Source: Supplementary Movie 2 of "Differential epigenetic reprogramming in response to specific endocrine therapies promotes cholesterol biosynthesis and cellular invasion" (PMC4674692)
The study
The authors use MCF7 human breast cancer cells (oestrogen receptor alpha-positive) and sublines made resistant by long exposure to different endocrine therapies. They compare the lines' behaviour, gene expression and chromatin state.

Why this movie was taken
It is one of a set filming different lines in the same 3D invasion assay. This one shows MCF7T, the tamoxifen-resistant subline, routinely grown with 4-hydroxytamoxifen (10^-7, unit not given; presumably M). Cells were left in hanging drops (20 µl, about 5,000 cells) for 5 days to form 3D bodies, which the authors call organoids. These were then embedded in 10 µl Matrigel drops, covered with medium containing the relevant drug, and monitored in real time. The movie is a single greyscale view, apparently transmitted light, with no fluorescent marker described. In the still-image analysis, area at day 2 was compared with day 0; the movie's own frame interval and duration are not stated. No scale bar or clock is visible in the first and last frames.

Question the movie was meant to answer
Do tamoxifen-resistant cells in a 3D body move into the surrounding Matrigel, and if so how much and from where?

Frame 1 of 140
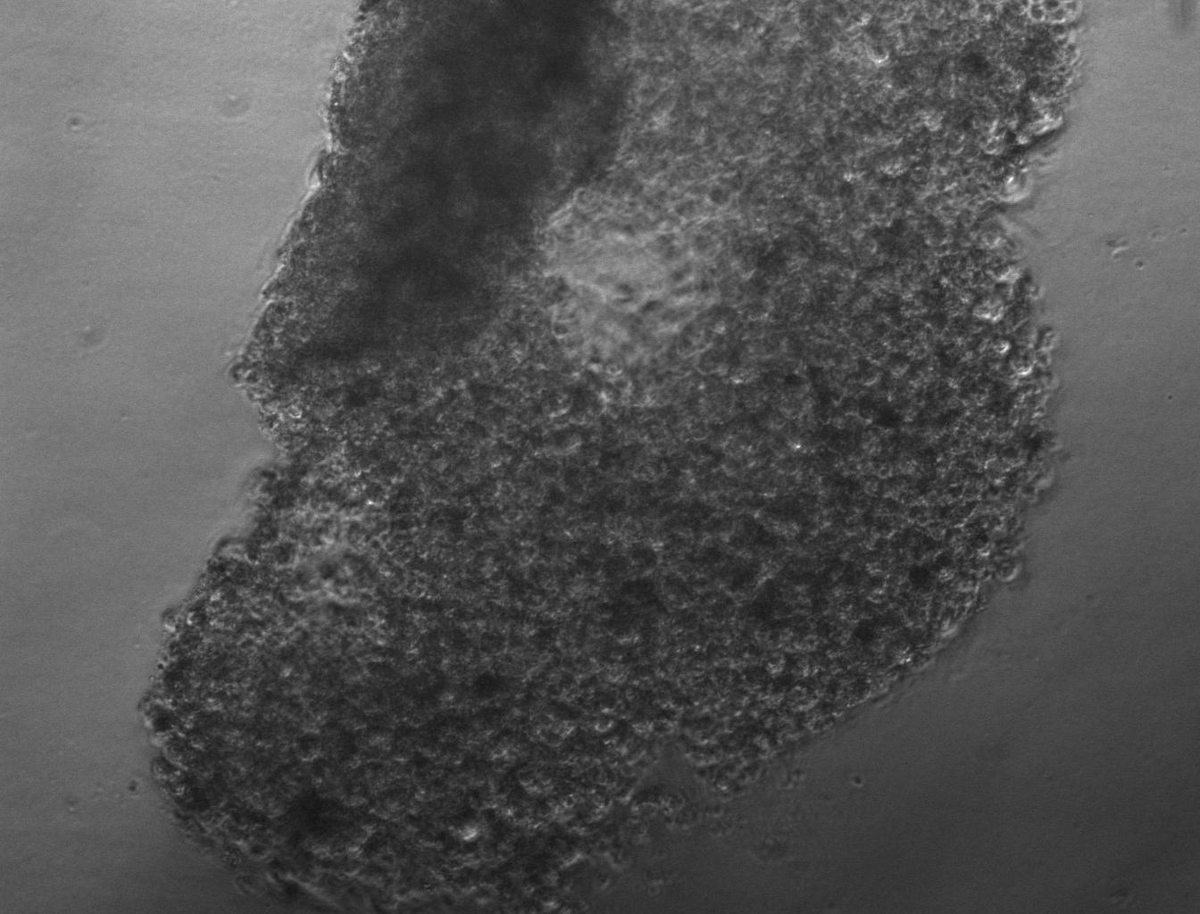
Thousands of tamoxifen-resistant MCF7 cells form one cohesive body here, held in Matrigel, a laminin- and collagen IV-rich gel resembling basement membrane. MCF7 cells are luminal epithelial cells, known from other work to bind one another strongly through E-cadherin. In hanging drops, with no surface to grip, such adhesion gathers cells into an aggregate. 4-Hydroxytamoxifen normally blocks oestrogen receptor-driven proliferation, but this subline has adapted to grow in it. To invade, rim cells would have to grip the matrix through integrins, extend actin-driven protrusions and open a path by force or proteolysis, either pulling neighbours along or detaching from them.

At the start the body looks non-invasive. Its margin is abrupt, scalloped by rounded cells, with no clear strands or elongated leader cells entering the gel; the few loose cells or fragments by the lower notch could predate embedding. The body is an uneven, sheet-like mass rather than a sphere: the dense lobe blocks more light, so it is probably thicker or folded, whereas the pale patch beside it is probably thin.

That shape matters, because a larger outline later could reflect invasion, proliferation or flattening of the thick lobe. Protrusions or cells crossing the margin would argue most directly for invasion.

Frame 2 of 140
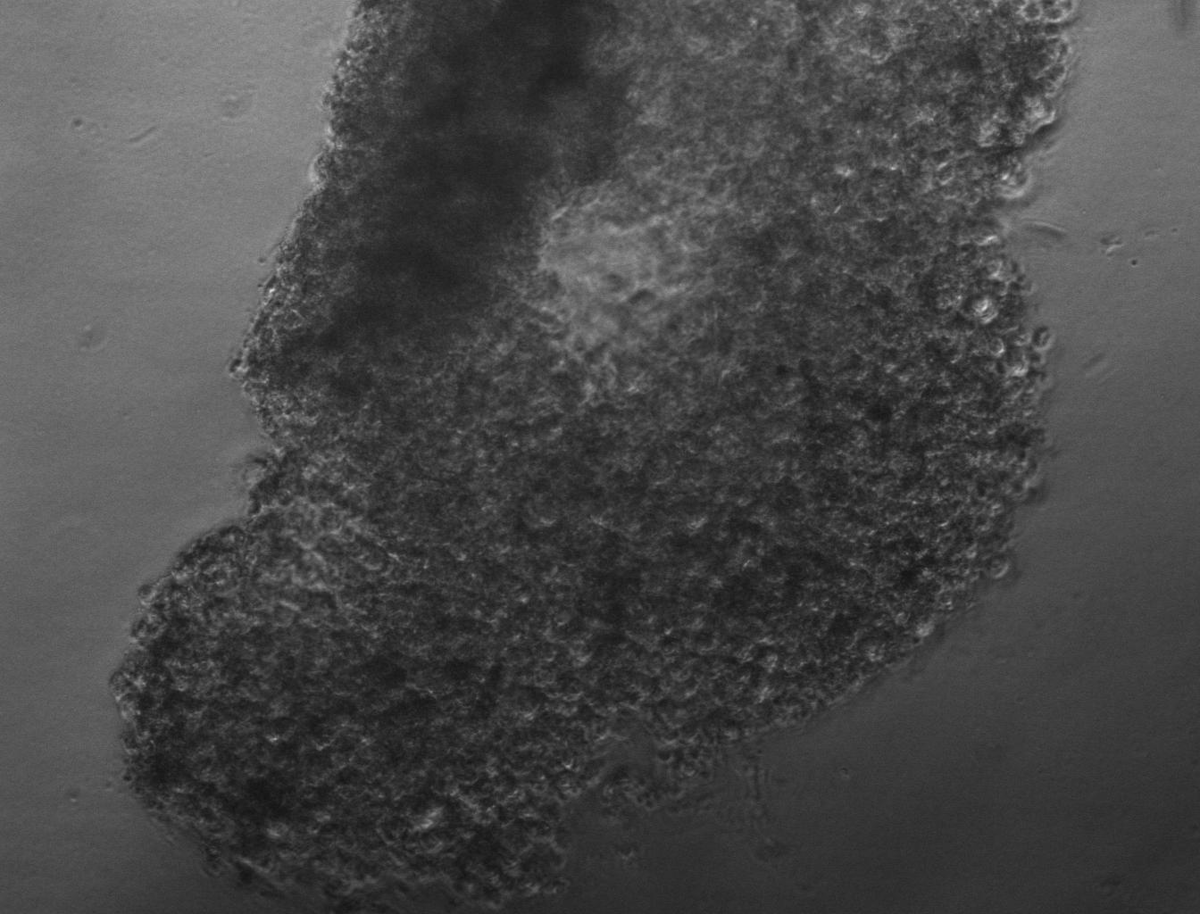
The aggregate is bending as a connected tissue rather than sending cells into the gel. Its lower lobe has swung outward and up toward the dense lobe, sharpening the crease between them into a fold, while the notch on the opposite side has opened. Surface texture moves with the lobe. The far flank draws slightly inward, and specks in the nearby gel creep inward by about as much, whereas the lobe moves several times further, so stage drift does not explain its swing.

Strong cell-cell adhesion would let the lobe move as one piece. The force is probably actomyosin tension pulling the tissue more compact, though elastic recoil after embedding or early settling of the gel could do the same. The lobe's advance therefore should not be scored as invasion.

The rim stays rounded and abrupt. A few thin rods and a curved line now lie detached in the gel, one beside the far-flank indentation; they were not there before and have no cell behind them, so they are probably loose filaments. Faint lines near the lower notch run toward a dark spot that keeps a fixed place in the image and is probably dirt in the optics, not a loose cell.

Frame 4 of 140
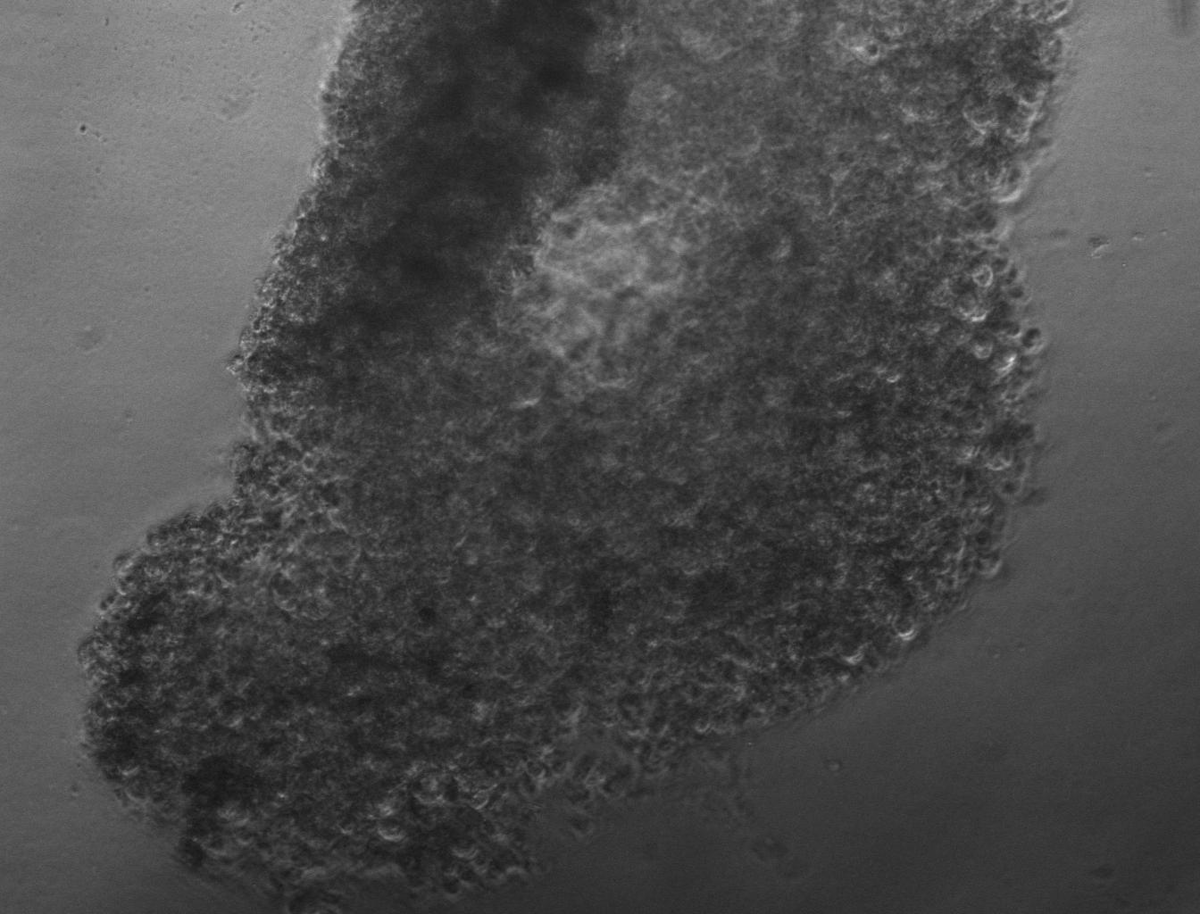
The aggregate is still deforming as one connected tissue, its lower lobe continuing outward and up. The lobe's tip, crease side and notch side travel together, and dark patches within it shift the same way, so its cells are probably keeping their contacts and being carried along. The far flank again draws in a little. The lobe's steps are shrinking: each frame it moves less than in the one before, and by now about half as far as in the first. A decaying movement is what elastic or viscous relaxation after embedding would give, so it does not call for sustained actomyosin tension, although tension could still contribute.

The tissue just above the crease bulges outward, making that indentation shallower. Local rounding under tissue tension would do this, reducing exposed surface without cells entering the matrix.

Rim cells remain rounded, with no clear leader cells or strands. The faint lines below the notch have blurred rather than lengthened, which gives no support for an extending cell process, though a focus change could hide fine protrusions.

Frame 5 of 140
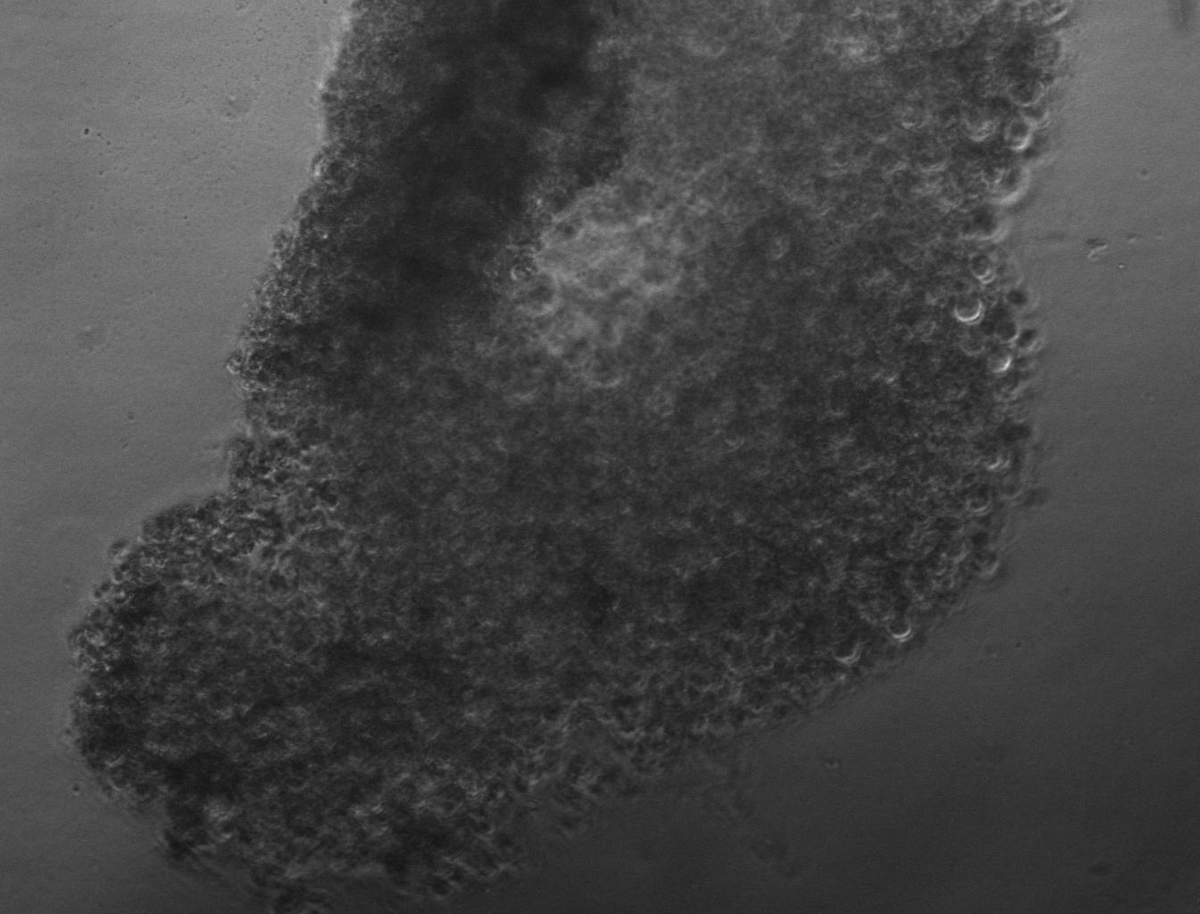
The lower lobe keeps creeping outward as one cohesive piece. Its tip, underside and inner dark patches advance together by a small step, while a dark spot deeper in the main body stays almost fixed. Displacement therefore fades toward the body, so the tissue between must be bending or stretching, probably with some slippage between neighbouring cells, as in a viscous aggregate under tension.

A speck just beyond the lobe barely moves, and if anything shifts the opposite way. If it lies at the same depth, the gel is not carrying the lobe along, which weakens my gel-settling explanation and favours forces within the aggregate, though local gel release or softening remains possible.

The shoulder above the crease moves outward too, so this flank is shifting more broadly than the lobe alone. Its cells stay packed and rounded, with no clear strands entering the gel. The crisper outlines of far-flank cells probably reflect focus, not a change in the cells.

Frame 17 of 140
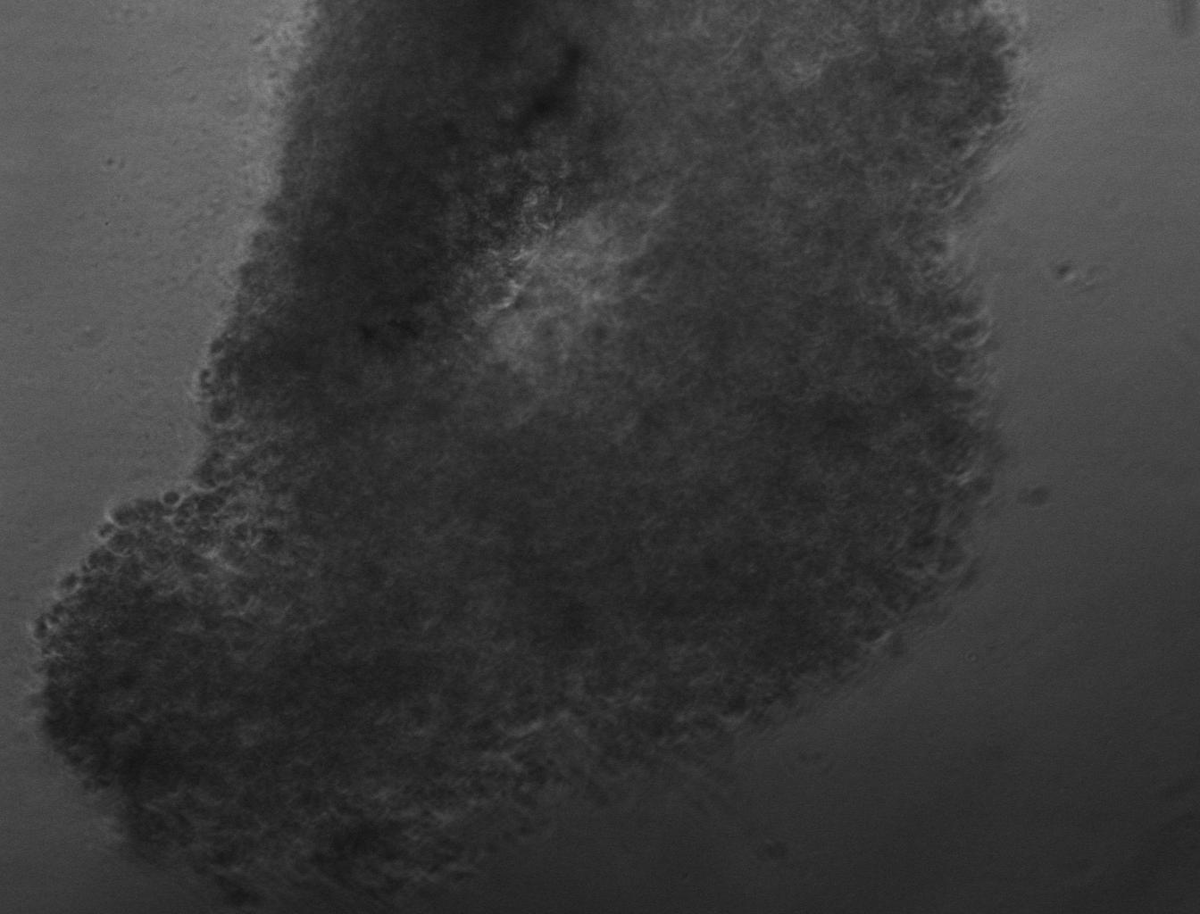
The cohesive body is now shifting as a whole, not just bending its lobe, while the gel closes in on it from both sides. The lobe made most of its advance early in this interval and then nearly stalled, as a relaxing tissue would. The opposite flank kept retreating and developed a shallow indentation. The deep dark spot has moved the same way, so the main body no longer acts as a fixed anchor. Cells sliding past neighbours under actomyosin tension could do this, though slow rolling or resettling remains possible.

The speck pair beside the retreating flank travels inward by about half as much as the flank itself, and specks on the opposite side of the body move inward too, against the tissue's own shift. The matrix is therefore contracting toward the body from both sides. Rim cells may be pulling on it through integrins, or the gel itself may be shrinking or settling.

The pale patch shrinks and dims beside the dense lobe, consistent with thickening or overlap, although focus has worsened. No cell strands clearly enter the gel; faint oblique lines at the lower rim remain ambiguous.

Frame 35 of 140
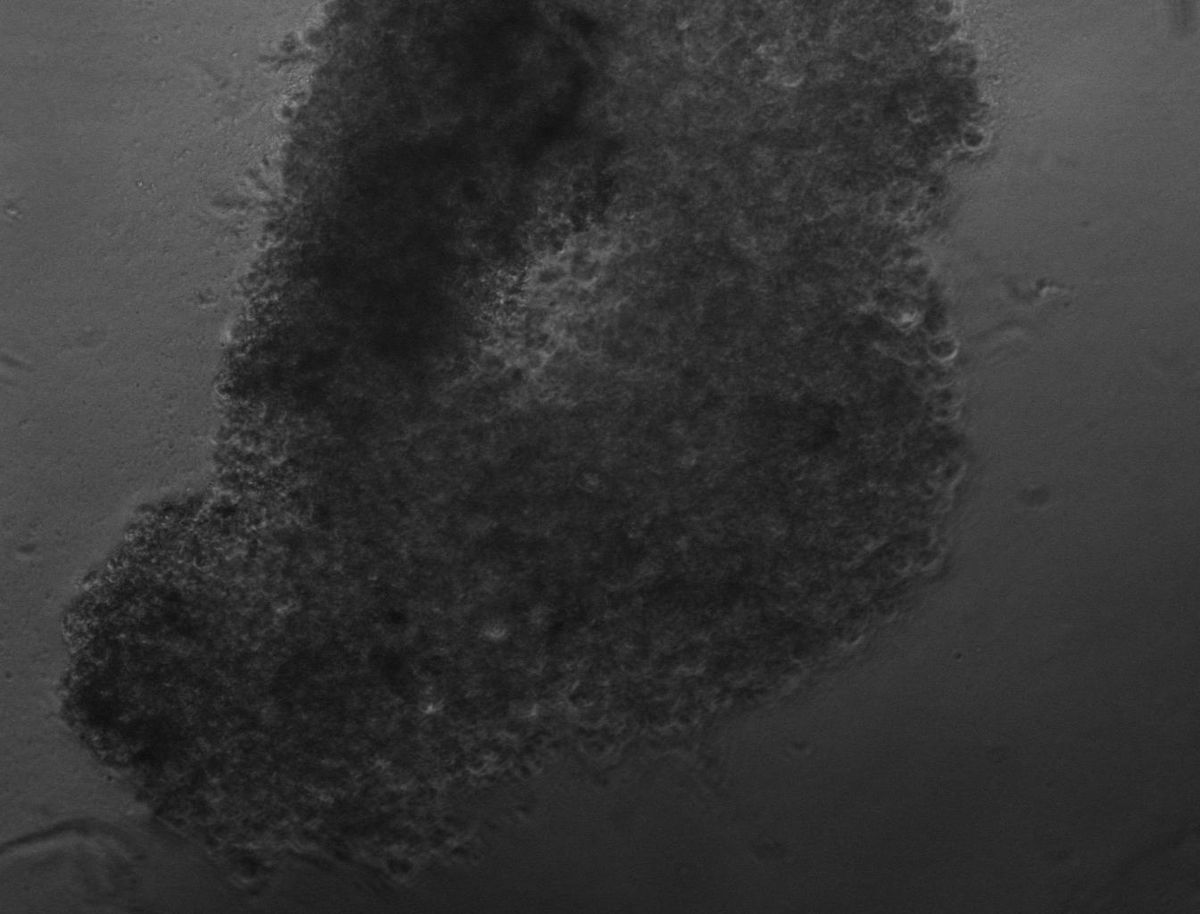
The body is now drawing in from both sides, and the gel around it draws in at the same rate. The far flank keeps retreating but slows, while the lobe has reversed its earlier advance and its tip creeps back toward the main body. The span between them falls by about 4%, and gel specks on the two sides converge by about 4% as well. Contraction of bound cells pulling on attached matrix could do this, but so could a gel that shrinks and carries the tissue with it.

Short, splayed tufts now project into the gel from the flank of the dense lobe. They are absent when focus first sharpens and appear two to three frames later, first as rod-like pieces out in the gel, then splayed against the rim. Curved filaments drift into the gel on both sides of the body at about the same time, one of them beneath the lobe. The tufts therefore look like loose filaments that lodged, not protrusions grown by rim cells. They then persist without clearly lengthening, and no cell bodies move out along them. The finer spikes along the lower rim remain ambiguous.

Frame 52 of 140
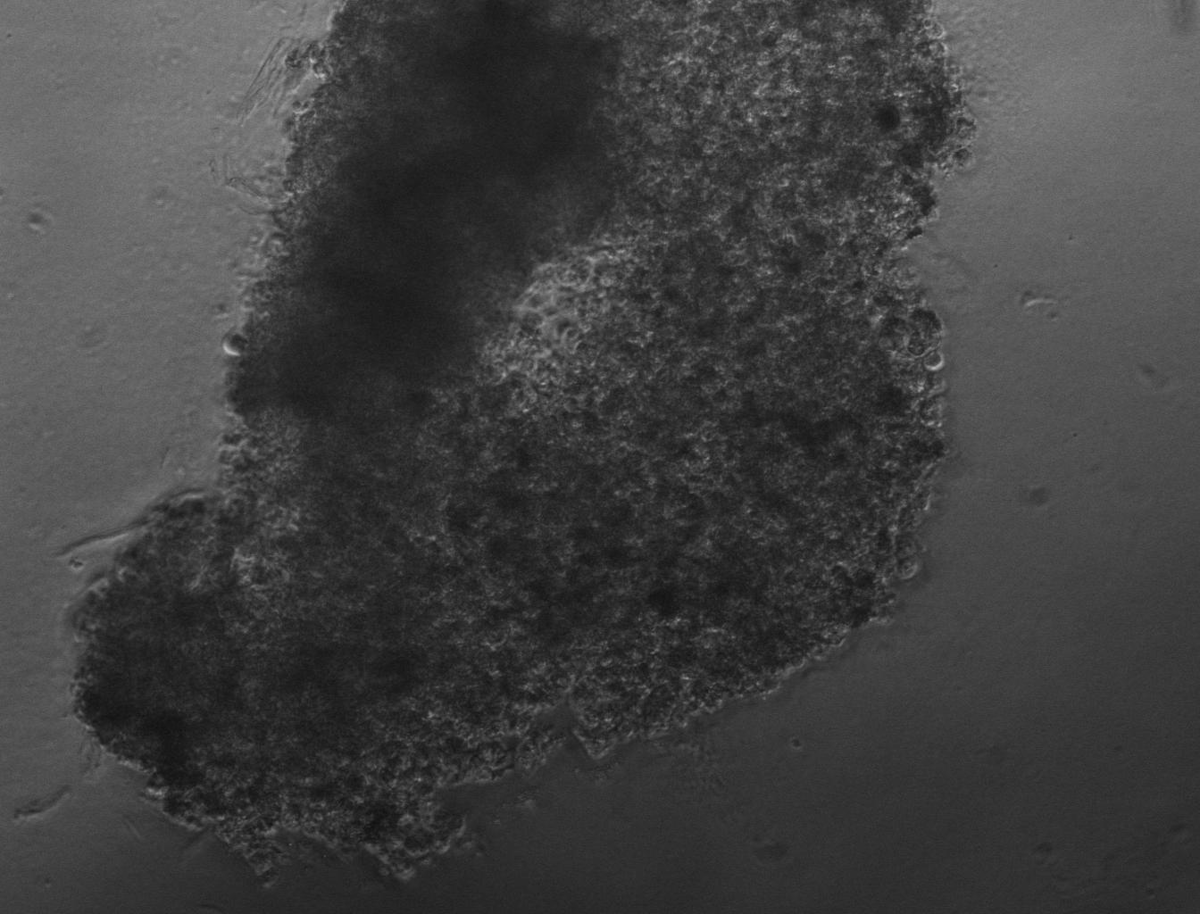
The tissue goes on narrowing slowly as one cohesive piece. The far flank edges inward and the lobe tip edges back toward the main body. Gel specks on both sides again move inward by at least as much as the neighbouring rim, so tissue and matrix are contracting together. Rim cells may be pulling the gel, or the gel may be shrinking around them; the narrowing alone cannot say which.

Focus shifts late in the interval: the thinner tissue sharpens while the dense lobe blurs, which supports that lobe being thicker or lying at another depth. The new surface grain and dark spots are therefore not evidence of cell change.

One rim cell on the dense lobe's flank becomes rounder and more prominent before that shift. It could be entering mitosis, being extruded or dying; it stays attached.

The curved line beneath the lobe has vanished, and others have appeared beside the crease and upper flank, which fits drifting filaments better than invading strands. The splayed tufts never clearly lengthened, and no cells visibly leave.

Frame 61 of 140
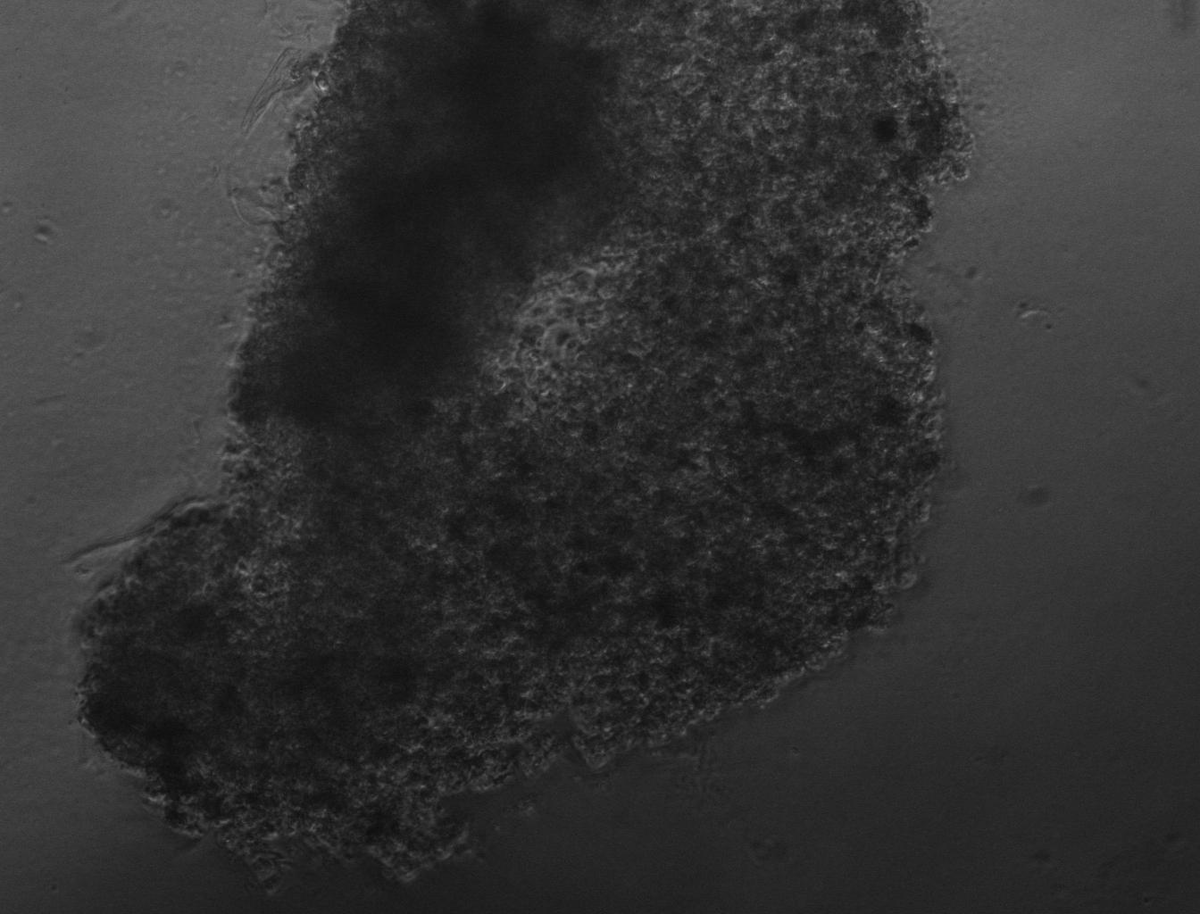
The body continues to narrow very slightly as one cohesive tissue, with no net spread into the gel. The lobe tip and far flank each edge inward, but gel specks beside both move further inward than the rim does. Rim cells pulling on the gel should move at least as far as the matrix they pull, so shrinkage of the gel itself now looks at least as likely as cell contraction. Tissue and gel also share a larger downward drift, from settling or stage movement.

The rounded cell on the dense lobe's flank stays plump at first, shrinks to a small remnant within one frame and is gone in the next, while its neighbours stay equally sharp. Loss of focus does not explain that. It may have lysed, collapsed, detached or sunk back into the rim; no daughter pair or escaping cell is visible.

The upper-flank tufts bend slightly but do not lengthen, and no cell bodies follow them, so they still do not show invasion.

